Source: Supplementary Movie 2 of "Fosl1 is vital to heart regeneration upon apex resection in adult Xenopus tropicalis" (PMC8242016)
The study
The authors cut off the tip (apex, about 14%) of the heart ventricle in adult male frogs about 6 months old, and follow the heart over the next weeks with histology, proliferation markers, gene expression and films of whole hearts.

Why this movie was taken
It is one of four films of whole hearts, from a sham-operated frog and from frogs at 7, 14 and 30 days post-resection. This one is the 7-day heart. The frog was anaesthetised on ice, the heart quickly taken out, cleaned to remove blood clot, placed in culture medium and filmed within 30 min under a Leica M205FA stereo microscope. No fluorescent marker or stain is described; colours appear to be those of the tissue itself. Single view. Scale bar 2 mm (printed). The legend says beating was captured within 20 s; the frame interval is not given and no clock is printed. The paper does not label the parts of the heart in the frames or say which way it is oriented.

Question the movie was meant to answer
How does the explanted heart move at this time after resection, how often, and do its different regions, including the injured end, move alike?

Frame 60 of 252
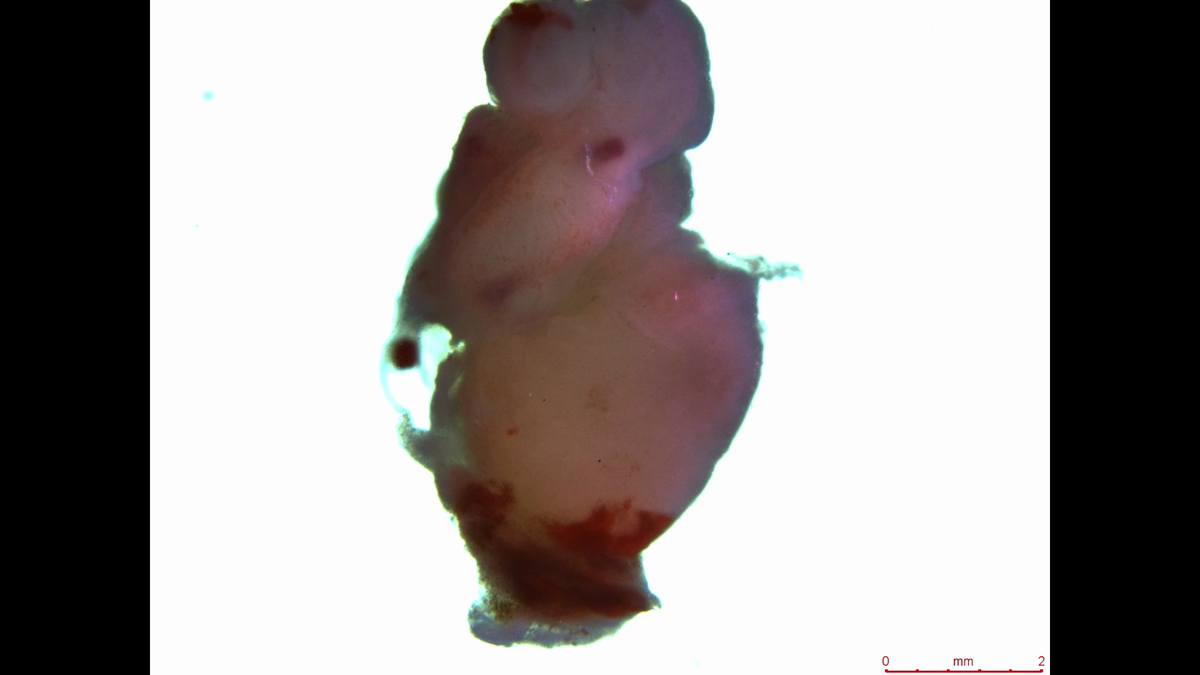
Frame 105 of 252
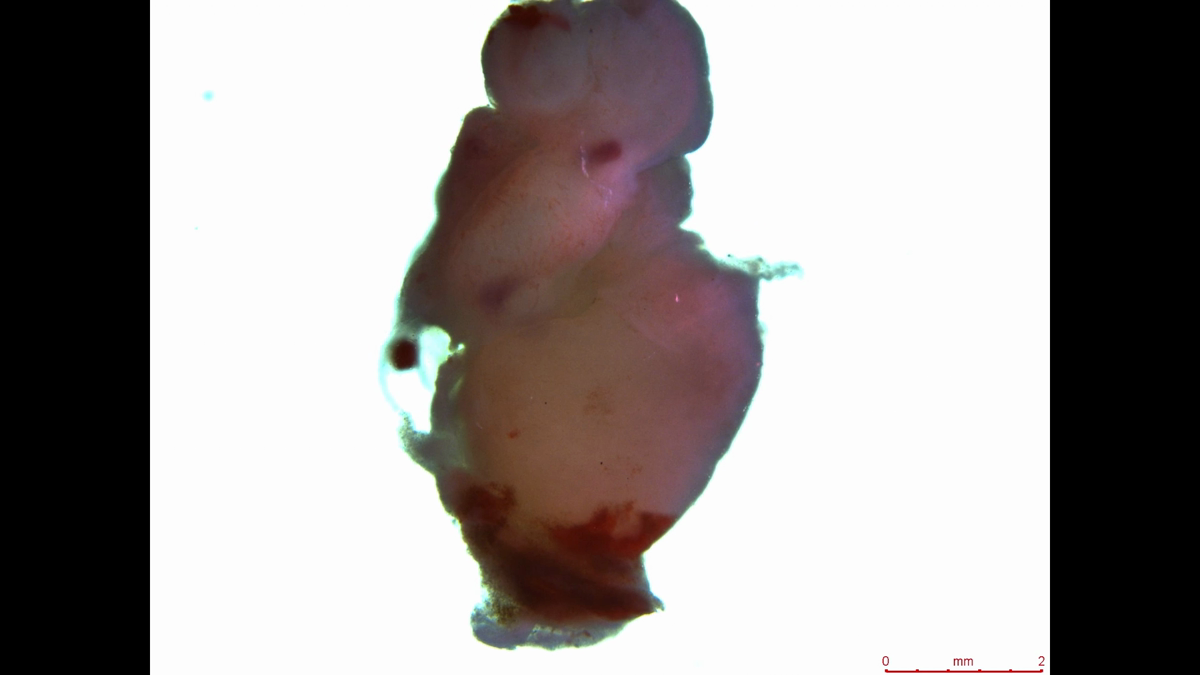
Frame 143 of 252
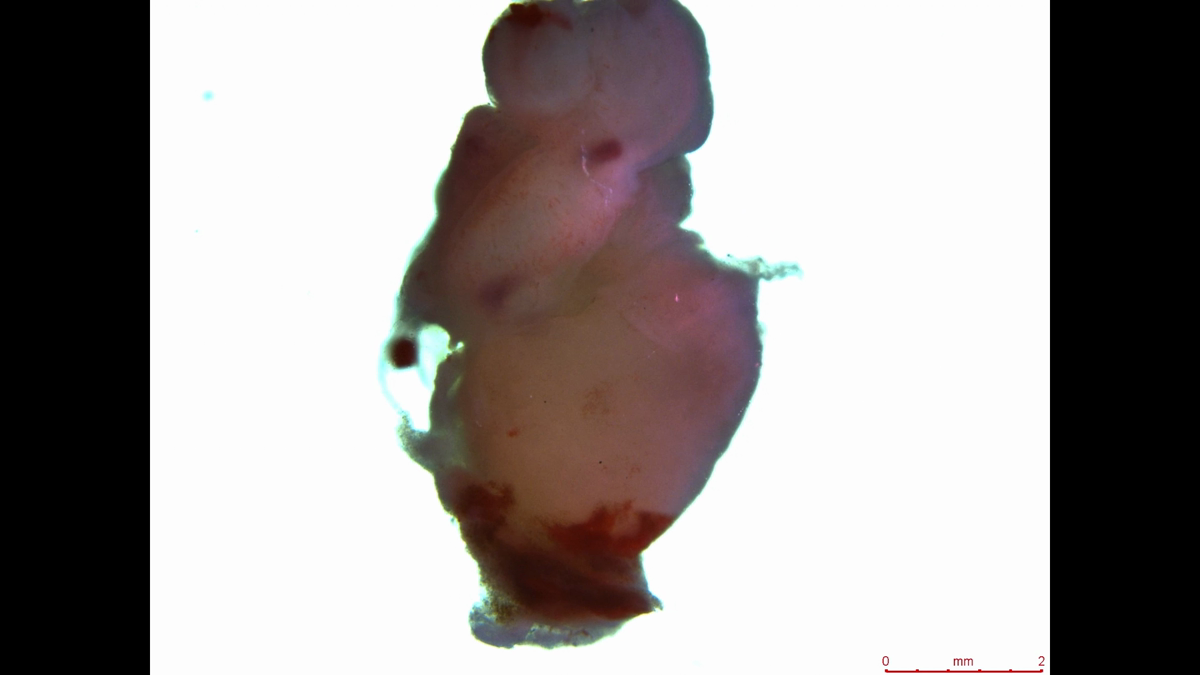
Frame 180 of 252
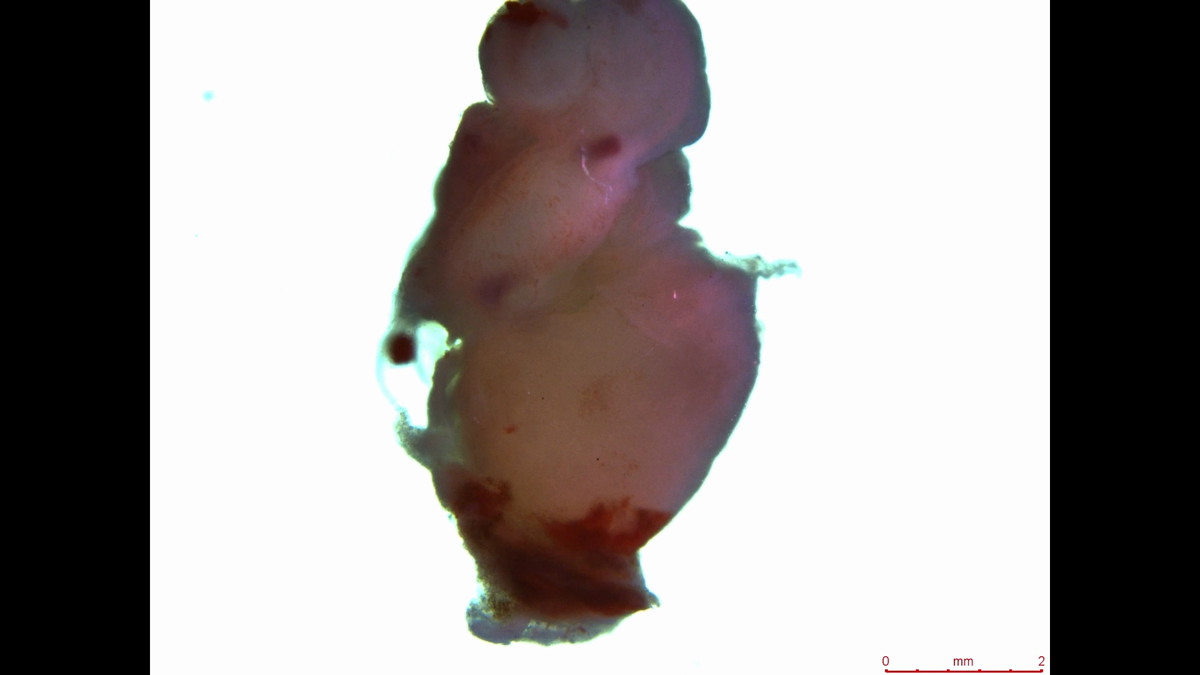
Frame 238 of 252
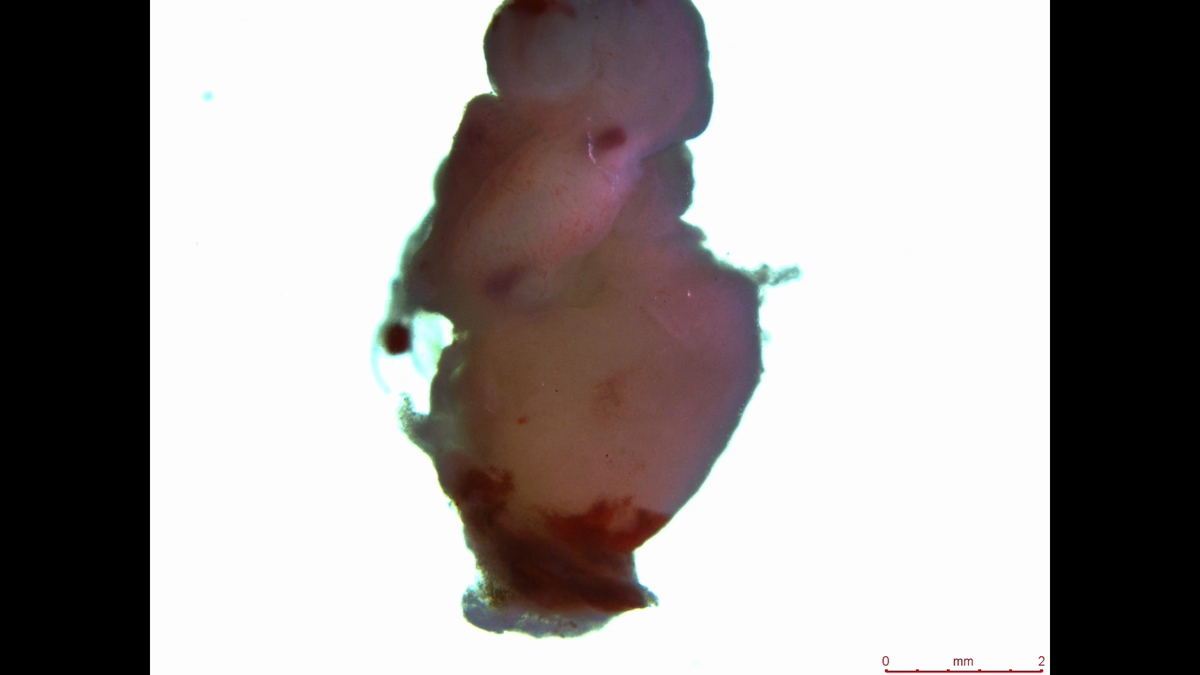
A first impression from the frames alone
Border strip lengthens while the ventricle shortens. Frames and notes: in measured ventricular beats this strip stretches by 8-9% and recovers on relaxation, while the wall above is drawn toward the base. The stretch is absent in unanswered cycles, so it belongs to ventricular contraction, not rocking. Inference: non-contracting or late-contracting border muscle bulging or being pulled, as injured myocardium does in other hearts. A cap held by its support while the ventricle rolls could mimic it.

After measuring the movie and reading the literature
Stretch above the clot: uninjured heart shows it
In all six ventricular beats of this one injured frog heart parts of the wall just above the clot look about 2-5% longer while wall nearer the base looks about 2% shorter, but the tip of the one uninjured heart lengthens in all 14 of its beats too, so the film gives no evidence that the border muscle is damaged, and its cause is untested.

What cannot be tested comes first: with one view, one heart per condition and no calcium or muscle marker, this film cannot show whether border muscle contracts, and the one mechanical test available, a rigid-roll model, failed to explain the size of the effect.

The first reader saw wall above the blood-rich cap lengthen 8-9% in ventricular beats while the wall above shortened. The ventricle answers every second atrial beat, a useful internal comparison. Landmark tracking confirms a smaller, beat-locked lengthening in 6 of 6 beats for three of four gauges: 3.3-3.8%, 2.6-4.1% and 1.6-4.9%, against at most 1.4% in unanswered cycles. The fourth gauge shows none. A dense right-hand strip agrees (2.2-3.5%, 6 of 6), while a left box, mostly clot, shortens. The left basal wall shortens about 2%, but the line from the AV groove to the dot lengthens, the whole axis shortens only about 1%, and the outline does not clearly shrink. So the observation is partly right; 8-9% is not reproduced.

The injury reading is undercut by the control. In the sham heart the apex lengthens 1.9-5.2% in 14 of 14 beats while the base shortens, also with outline patches removed. The 14-dpr apex does so in 0 of 12 beats and the 30-dpr apex in 7 of 15. The pattern thus does not follow injury across these four hearts, though one sham is thin evidence.

Part of the appearance may be projection. In the same beats the 7-day heart turns 6-7 degrees and its left and right walls change apparent width in opposite senses by 10-15%. But the fitted roll predicts under 1% in the right strip, and tracks beat-to-beat size weakly (r 0.39). Real uneven strain probably contributes; how much is untested. Absence from unanswered cycles does not decide this, since roll also belongs to the ventricular beat.

The paper judged systolic motion by eye and plots only beat frequency; its sections show clot, fibrin and matrix at 7 dpr. Nearest known work: systolic border stretch in loaded pig hearts, not above normal when unloaded, and akinetic or dyskinetic segments in cryoinjured zebrafish. This explanted heart ejects little visible volume.

Verdict: observation partly confirmed; border dysfunction not supported; ordinary uneven motion, with or without roll, is the safest account.

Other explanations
1. Non-contracting or late border muscle stretched by contracting wall above (about 12%). For: 6 of 6 beats in three of four gauges and near zero in atrial-only cycles; clot, fibrin and matrix at the 7-dpr wound; roll model under-predicts it. Against: sham 14 of 14; no visible ejection to load the border; in isolated pig hearts border stretch in unloaded hearts did not exceed that of normal tissue (PMC9579492). No calcium or muscle marker, so not tested.
2. Pure out-of-plane roll or tilt (counted inside the best explanation; as sole cause about 15%). For and against as above.
3. Cap held by the dish (about 5%). Against: cap points move with the wall by about 20 px. Support drag on the whole heart is untested.
4. Tracking noise or duplicated frames (under 5%). Against: 6 of 6, best gauge 3.3-3.8% vs rest SD 0.34%; duplicates removed; unchanged with wide search.
5. Atrial pull alone: rejected; atrial-only cycles give about 0 to +1.4%. This does not reject roll, which belongs to the ventricular beat.

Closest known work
Nearest opened: PMC9579492, isolated pig hearts with epicardial markers: border and ischaemic zones stretch in systole when loaded, not above normal tissue when unloaded; it also notes that normal systole has small positive strain across the shortening direction. Same: surface strain by landmark tracking. Differs: species, ischaemia, loading.
PMC4274112 (opened): zebrafish cryoinjury, segments scored akinetic or dyskinetic in vivo.
PMC9926761 (opened): X. tropicalis resection by echo; ejection fraction lower at 5 days; no regional strain in passages read.
PMC5727962 (opened): X. tropicalis resection histology; beating called normal after bleeding stopped.
PMC13559005 (listing only): border-zone review.
Left as new: only a 2-5% single-view measurement in one resected frog heart, with a sham that does the same.

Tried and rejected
My first map of the left side was partly invalid: up to 71% of its points hit the search limit in beat 6 and 22-46% in beats 1, 4 and 5; redone, the left box shortens in 6 of 6 and the earlier +10.1% vanished. My first statement that stretch is on the right only was wrong: the left gauge from red spot to clot top also lengthens 6 of 6. My first statement that the 30-dpr tip mainly shortens was wrong by beat: 0 of 15 shorten over 1% and 7 of 15 lengthen over 1% against the base-shortening phase; its shortening in a check falls at another phase. Roll as sole cause: failed its size test. Dense maps in featureless mid-wall, at the outline and inside the cap were not used. First control tracking saturated, redone. Searches for frog surface strain and out-of-plane false strain found nothing closer.

